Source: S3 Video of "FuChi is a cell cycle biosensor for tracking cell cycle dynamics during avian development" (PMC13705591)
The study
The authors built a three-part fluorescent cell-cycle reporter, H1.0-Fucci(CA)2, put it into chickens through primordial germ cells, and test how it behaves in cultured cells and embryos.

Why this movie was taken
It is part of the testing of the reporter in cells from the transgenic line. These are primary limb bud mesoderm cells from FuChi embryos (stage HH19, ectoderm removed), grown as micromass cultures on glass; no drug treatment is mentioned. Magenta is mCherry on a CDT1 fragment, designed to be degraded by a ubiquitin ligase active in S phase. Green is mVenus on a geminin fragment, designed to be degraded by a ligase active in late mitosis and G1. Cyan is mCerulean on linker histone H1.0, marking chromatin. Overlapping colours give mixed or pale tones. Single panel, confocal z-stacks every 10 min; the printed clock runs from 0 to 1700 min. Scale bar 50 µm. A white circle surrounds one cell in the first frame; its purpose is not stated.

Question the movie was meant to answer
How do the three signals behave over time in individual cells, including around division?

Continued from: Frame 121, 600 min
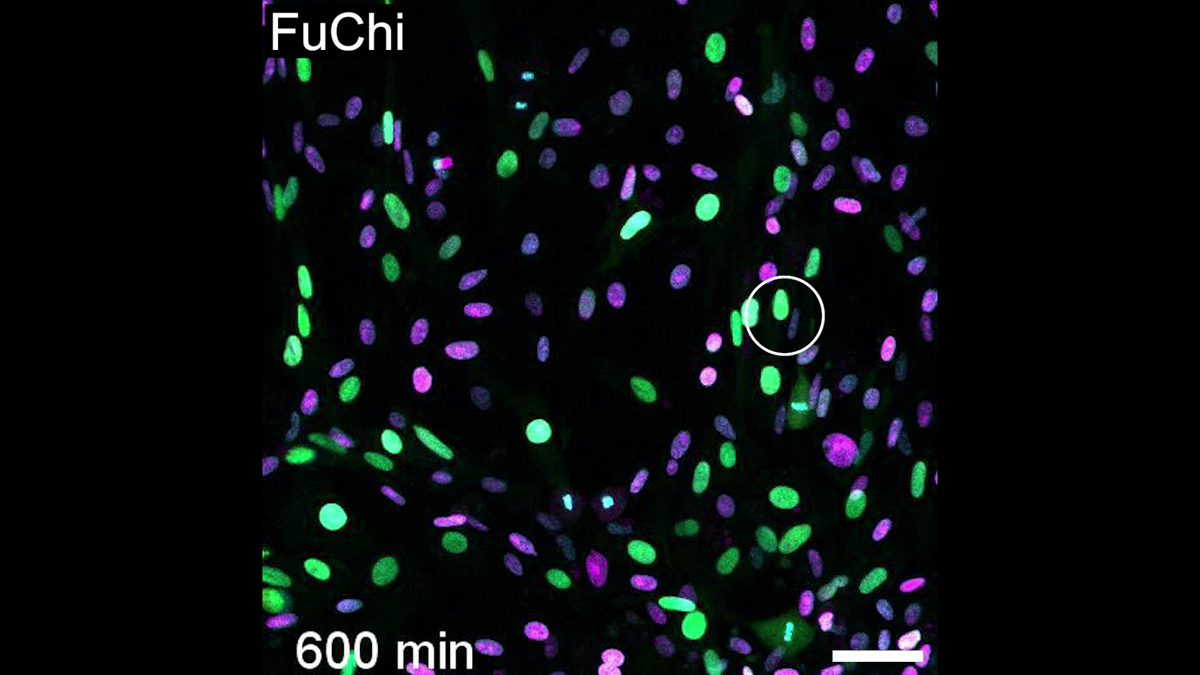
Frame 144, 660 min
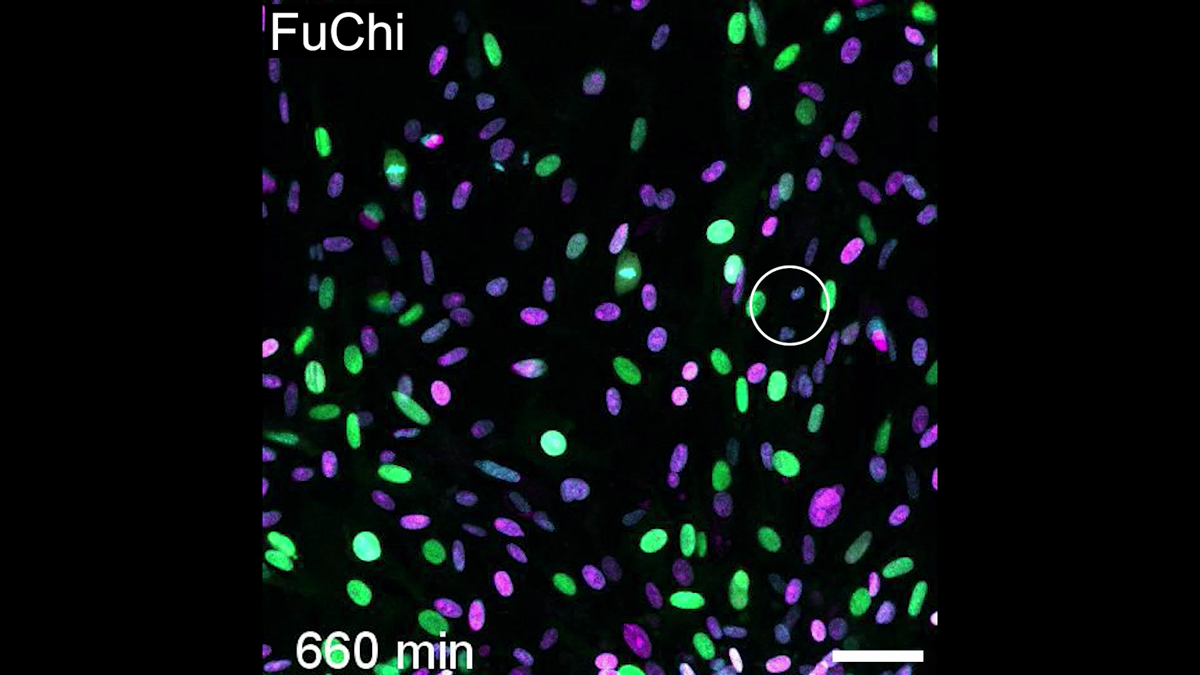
The circled cell was in late G2 at 600 min, which settles my S-or-G2 question. By 630 min its envelope had broken down, with geminin spread through a tapered cytoplasm around a metaphase plate. Geminin was dimmer around the plate at 640, two H1.0 masses were apart at 650, and by 660 min two small nuclei, its daughters, sit apart without geminin, carrying H1.0 and only weak CDT1. That matches the earlier order of geminin destruction at anaphase and CDT1 return in the new nuclei.

Mitotic entry is less uniform in timing. A bright cell nearby already had geminin around its compact nucleus at 600 min, looked similar at 630, and shows a clear plate only at 660. A long prophase, slow chromosome alignment, or both probably delayed APC/C, sparing geminin. By contrast, another nucleus, intact at 600 min, had unaligned chromosomes by 610 and separated masses in dim geminin by 630.

Two large round nuclei rich in geminin and H1.0 stay intact throughout, so high geminin alone does not mean division is imminent; G2 length probably varies.

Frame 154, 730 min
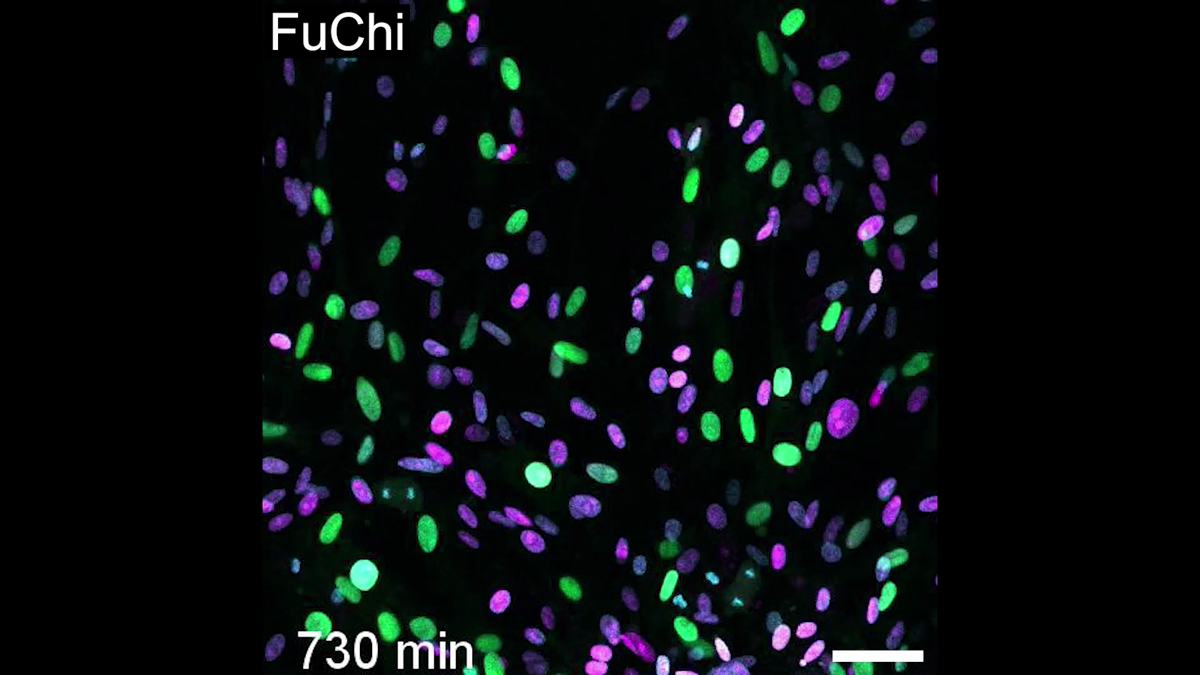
The mesoderm cells run through a cluster of divisions, several sampled finely enough to time geminin destruction against chromosome movement. Left of centre, a cell has an intact geminin-rich nucleus at 690 min, unaligned chromosomes in geminin-filled cytoplasm at 710, a plate at 720, and two separating H1.0 plates with only dim geminin at 730. Another cell to its left goes from prometaphase at 670 to the same dim anaphase at 690, and a large cell among the crowded lower nuclei matches it from 710 to 730. Most geminin therefore goes around anaphase onset, consistent with APC/C also releasing chromatid cohesion.

The slow-aligning cell that showed its plate at 660 min has separated H1.0 masses by 680, so its alignment was delayed but not blocked.

One of two adjacent bright nuclei has apparently entered mitosis by 710 and leaves geminin-free daughter chromatin by 720. Its neighbour stays intact, as do two large round nuclei elsewhere, supporting variable G2 length, though arrest remains possible.

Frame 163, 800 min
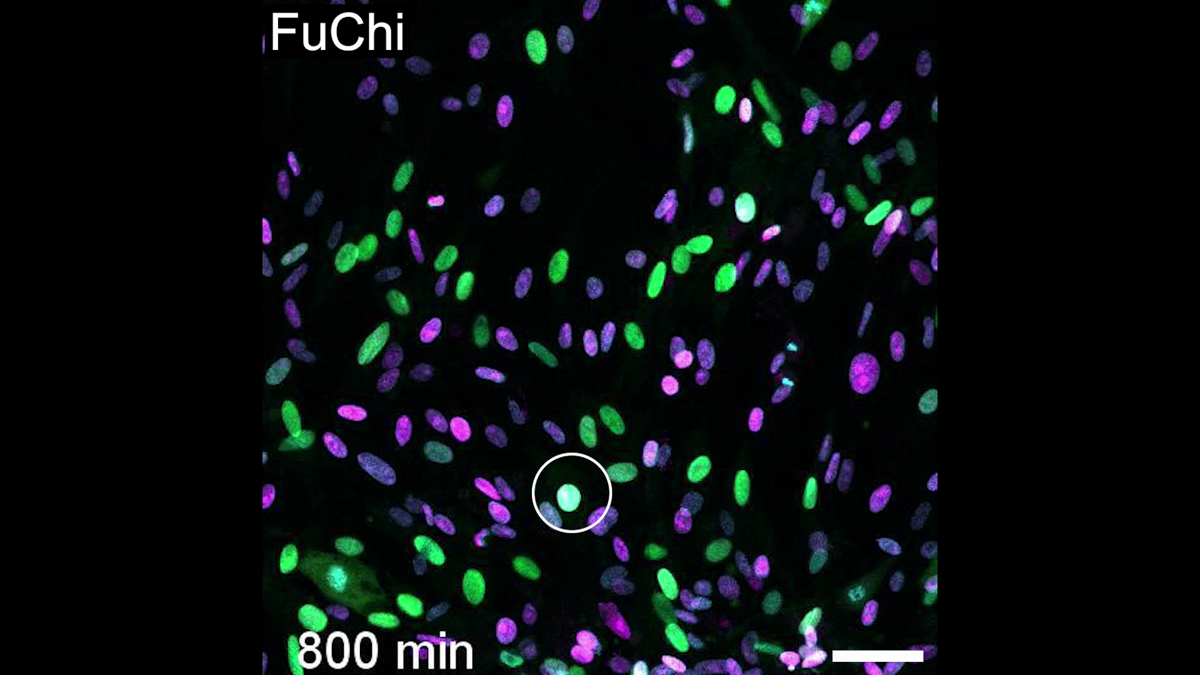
The mesoderm cells in late G2 now enter mitosis one after another, and two bright neighbours show that the switch is timed within each cell. The first is intact at 740 min. By 750 its envelope has broken down, with geminin spread through a tapered cytoplasm and a long process. At 770 its geminin is already dim around tightly spaced chromatin, and by 780 its two H1.0 masses are apart and geminin-free. Beside it, the second cell is only leaking geminin at 770 and still holds it around a metaphase plate at 780. By 800 it has almost certainly become the two compact, geminin-free masses, while the first cell's daughters are probably the loosened, CDT1-carrying nuclei alongside. APC/C activation is therefore probably controlled inside each cell.

The large round nucleus at lower left has also entered mitosis, with unaligned chromosomes in geminin-filled cytoplasm, so its earlier wait was a long G2 rather than arrest. The newly circled nucleus, another of those large ones, remains intact and rich in geminin and H1.0.

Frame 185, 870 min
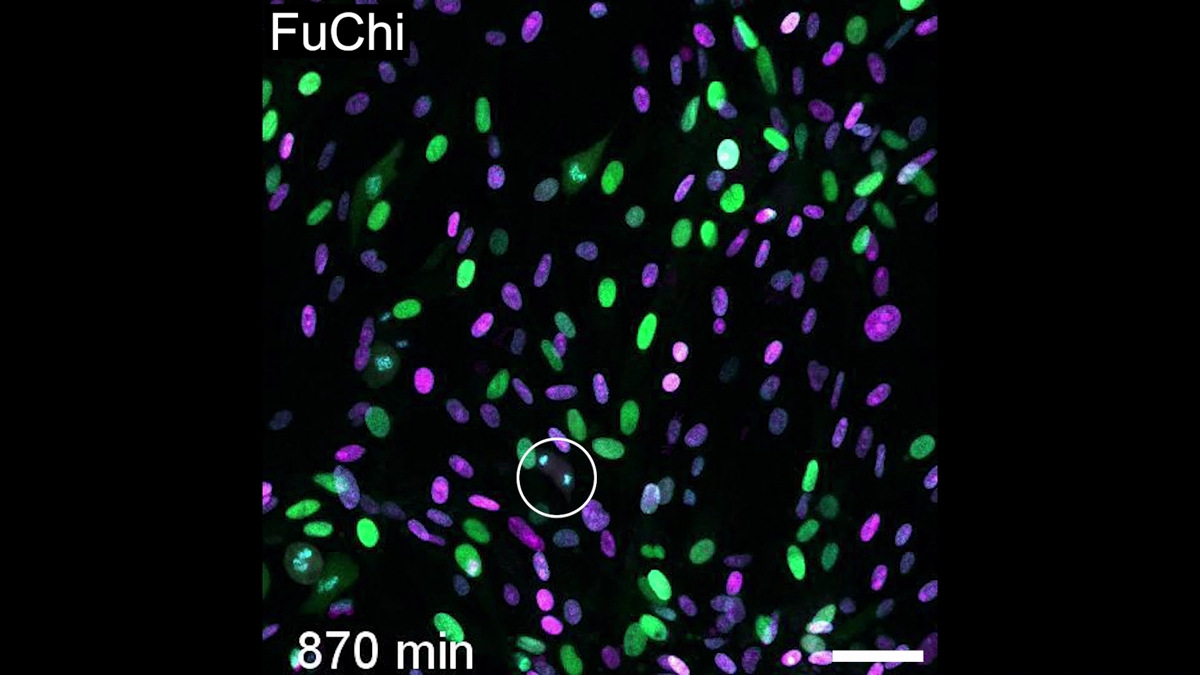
The circled cell shows how a nucleus prepares for mitosis, and why a pale tone must be read carefully. At 800 min it was rich in geminin and H1.0 with moderate CDT1. By 830 min all three signals were intense, but the nucleus had shrunk by about a third while its total CDT1 signal stayed level. The brightening is therefore mainly nuclear compaction, probably prophase, not a sudden CDT1 return. Total CDT1 had instead crept up over the preceding hours, which fits gradual accumulation in G2 once CUL4-DDB1 stops destroying it, though bright geminin may contribute to that reading.

The envelope had broken down by 840, with geminin through the cell around condensed chromosomes until 860. By 870 min two H1.0 masses lie well apart. Geminin in the cell body has dropped to about a quarter, but CDT1 there is nearly unchanged and now shows as a haze. So the cell did carry CDT1 into mitosis, and APC/C removed geminin selectively.

The large lower-left cell stayed in geminin-filled mitosis at 830 min. It is the rounded cell now showing clumped, perhaps separating chromosomes and pale, reduced geminin, so its mitosis was slow. Two tapered cells higher up have entered mitosis with geminin retained, while another large bright nucleus remains intact.

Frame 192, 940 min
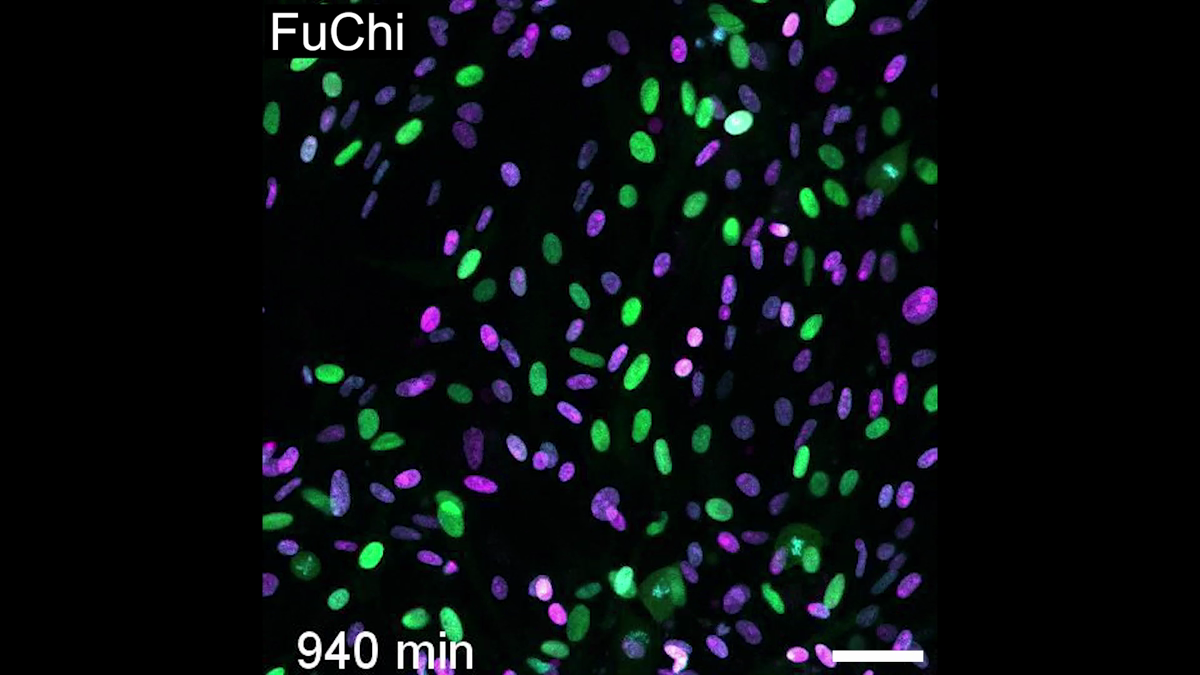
The circled cell's daughters have regained nuclear CDT1 unusually strongly, and the timing suggests they inherited it. At 870 min a CDT1 haze filled the dividing cell body. By 880 it had largely faded as the H1.0 masses turned paler, and by 890 both compact nuclei clearly carried CDT1, before they enlarged. On the displayed scale, the two nuclei together held about a third of the mother nucleus's CDT1 at 880, over half at 890 and about nine-tenths by 910, then levelled off. Such a plateau is what import of a finite inherited pool would give; synthesis may still contribute.

The slow lower-left cell repeated this: at 880 its chromatin was apart in a CDT1 haze without geminin, and small CDT1-carrying nuclei lay there by 890.

The two tapered cells higher up held geminin at 880 min but had geminin-free, separated chromatin by 890, repeating the rapid loss at mitotic exit. By contrast, the tapered mitotic cell beside the slow lower-left cell has rounded up and still holds geminin around clumped chromosomes at 940, about 70 min on, probably because its checkpoint remains active. Near the lower edge, a large cell in mitosis since 900 also retains geminin, so the length of mitosis varies considerably between cells.

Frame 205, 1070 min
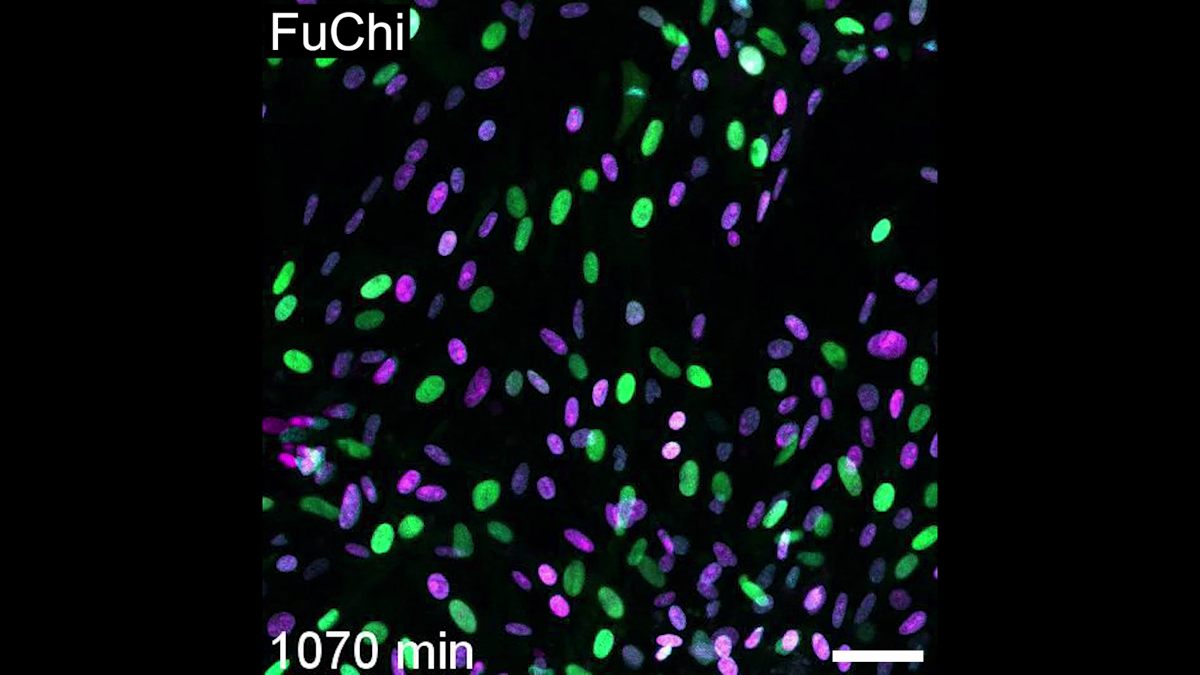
The mesoderm culture has partly torn or retracted, while the cells that remain keep cycling. A gap opened among cells right of centre by 980 min. Between 1050 and 1060 min a much larger bare area appeared at upper right as nuclei there were drawn aside, leaving one geminin-rich nucleus nearly alone by 1070. A second group, at the left edge, bunched between 1060 and 1070, moving fast enough to be displaced between channels. Each retraction within about 10 min is too abrupt for ordinary migration. The two groups moved at different times while most of the layer barely shifted, so actomyosin tension probably pulled loosely anchored cells together or off the glass; a knock to the dish fits less well. Missing nuclei therefore do not imply death or division.

Mitotic exit keeps its order. A spindle-shaped cell at metaphase at 960 min has two geminin-free H1.0 masses by 980, and two cells lower down repeat this at 1010–1030 and 1030–1050. The large cell near the lower edge held geminin until 1000, then left small geminin-free chromatin by 1010, so its mitosis lasted about 100 min but was not blocked. Another tapered cell, beyond the gap, is now at metaphase.

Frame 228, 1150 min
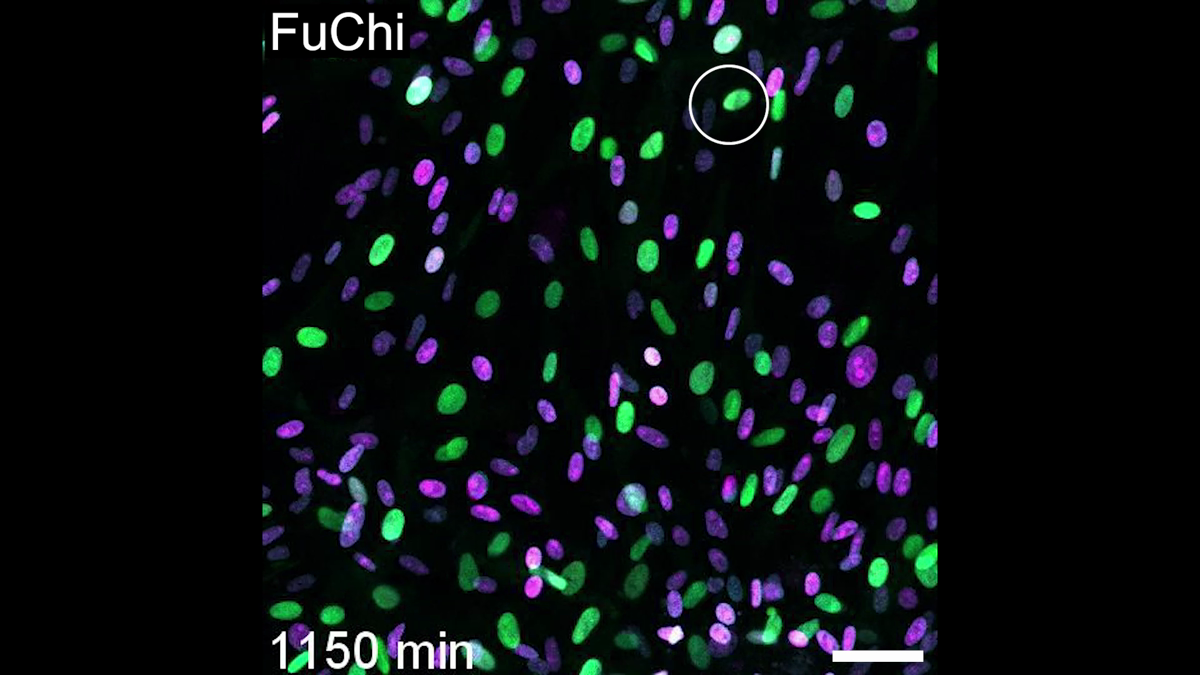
The mesoderm cells are now respreading as the torn or bunched layer relaxes. The bare area beside the circled cell has begun to refill by 1110 min, and by 1150 several nuclei lie within it, while the crowd at the left edge has loosened into separate nuclei. Neighbouring groups moved in different directions, which argues against a simple shift of the dish. Recoil and active migration probably both contribute. The recovery also refines my earlier picture: part of the tear was probably reversible contraction rather than lasting detachment.

Mitosis continues through the disturbance. The cell at metaphase at 1070 had two separated H1.0 masses without obvious geminin by 1080, only 10 min later. Beside the bunched cells, another went from unaligned chromosomes in geminin at 1090 to a plate at 1100 and two small, geminin-free masses at 1110. Being next to a retraction therefore did not stop chromosome segregation or geminin destruction.

The circled nucleus is probably one already geminin-rich at 1070 min. It stays intact through 1150, so S or G2 remains open. The large CDT1-rich nucleus keeps its CDT1, favouring prolonged G1 or arrest.

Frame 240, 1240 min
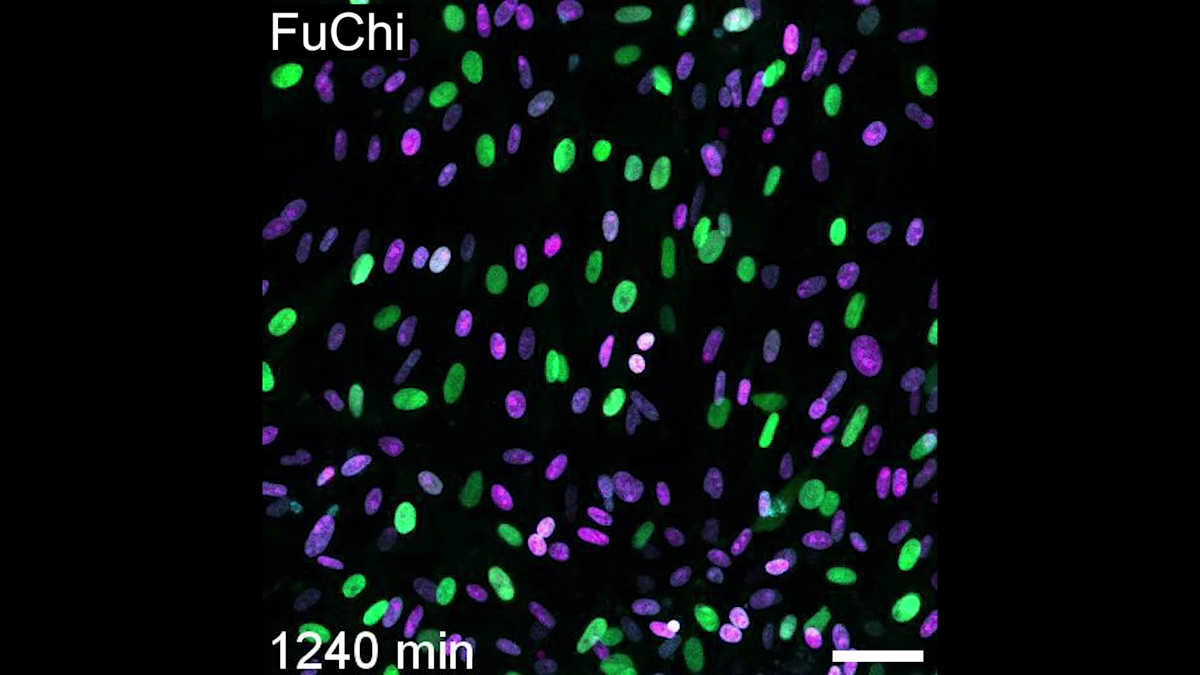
The circled cell was in late G2 at 1150 min, settling my S-or-G2 question. By 1170 its envelope had broken down, releasing geminin around condensed chromosomes, and at 1180 a compact H1.0 plate still sat in geminin. By 1200 two small, geminin-free masses had replaced it, and weak CDT1 was apparent in one by 1210.

Several lower cells follow the same order independently. Two in geminin-filled mitosis at 1180 min differ: one has geminin-free, separated chromatin by 1200, the other still holds geminin then and separates by 1210. At the left, a cell in mitosis at 1210–1230 has probably produced the two well-separated H1.0 masses now seen, while at lower right another has just entered mitosis, with clumped chromosomes in tapered, geminin-filled cytoplasm.

The layer keeps respreading, and division continues within it, so the tear did not generally stall the cycle. The large CDT1-rich nucleus is unchanged, again favouring long G1 or arrest.

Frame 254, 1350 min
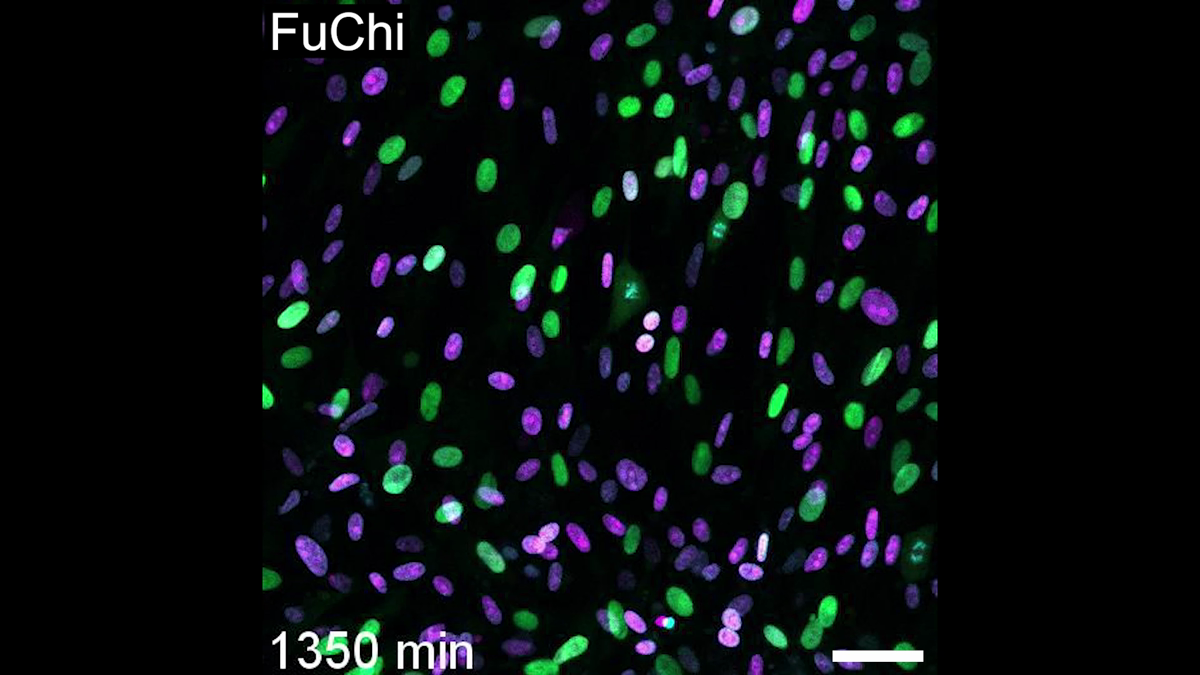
The mesoderm cells show both halves of the reporter cycle again, with S-phase entry much slower than mitotic exit. Left of centre, a pale nucleus carrying all three signals at 1240 min loses CDT1 until geminin and H1.0 dominate by 1280, and geminin strengthens further by 1350. A dim nucleus near the large CDT1-rich one, with little CDT1 to lose, becomes plainly geminin-rich by about 1310. This fits CUL4-DDB1 clearing CDT1 while geminin, free from APC/C, accumulates over tens of minutes.

Division is faster. The bright cell beside a large geminin-rich nucleus leaks geminin into a tapered process at 1330 and has two separated H1.0 plates with dim geminin by 1350. At lower right, one cell goes from metaphase at 1280 to anaphase at 1290, and another follows between 1330 and 1350. Near the centre, a nucleus intact at 1330 now has unaligned chromosomes in geminin-filled cytoplasm, probably before APC/C is fully active.

The large CDT1-rich nucleus still has not entered S phase.

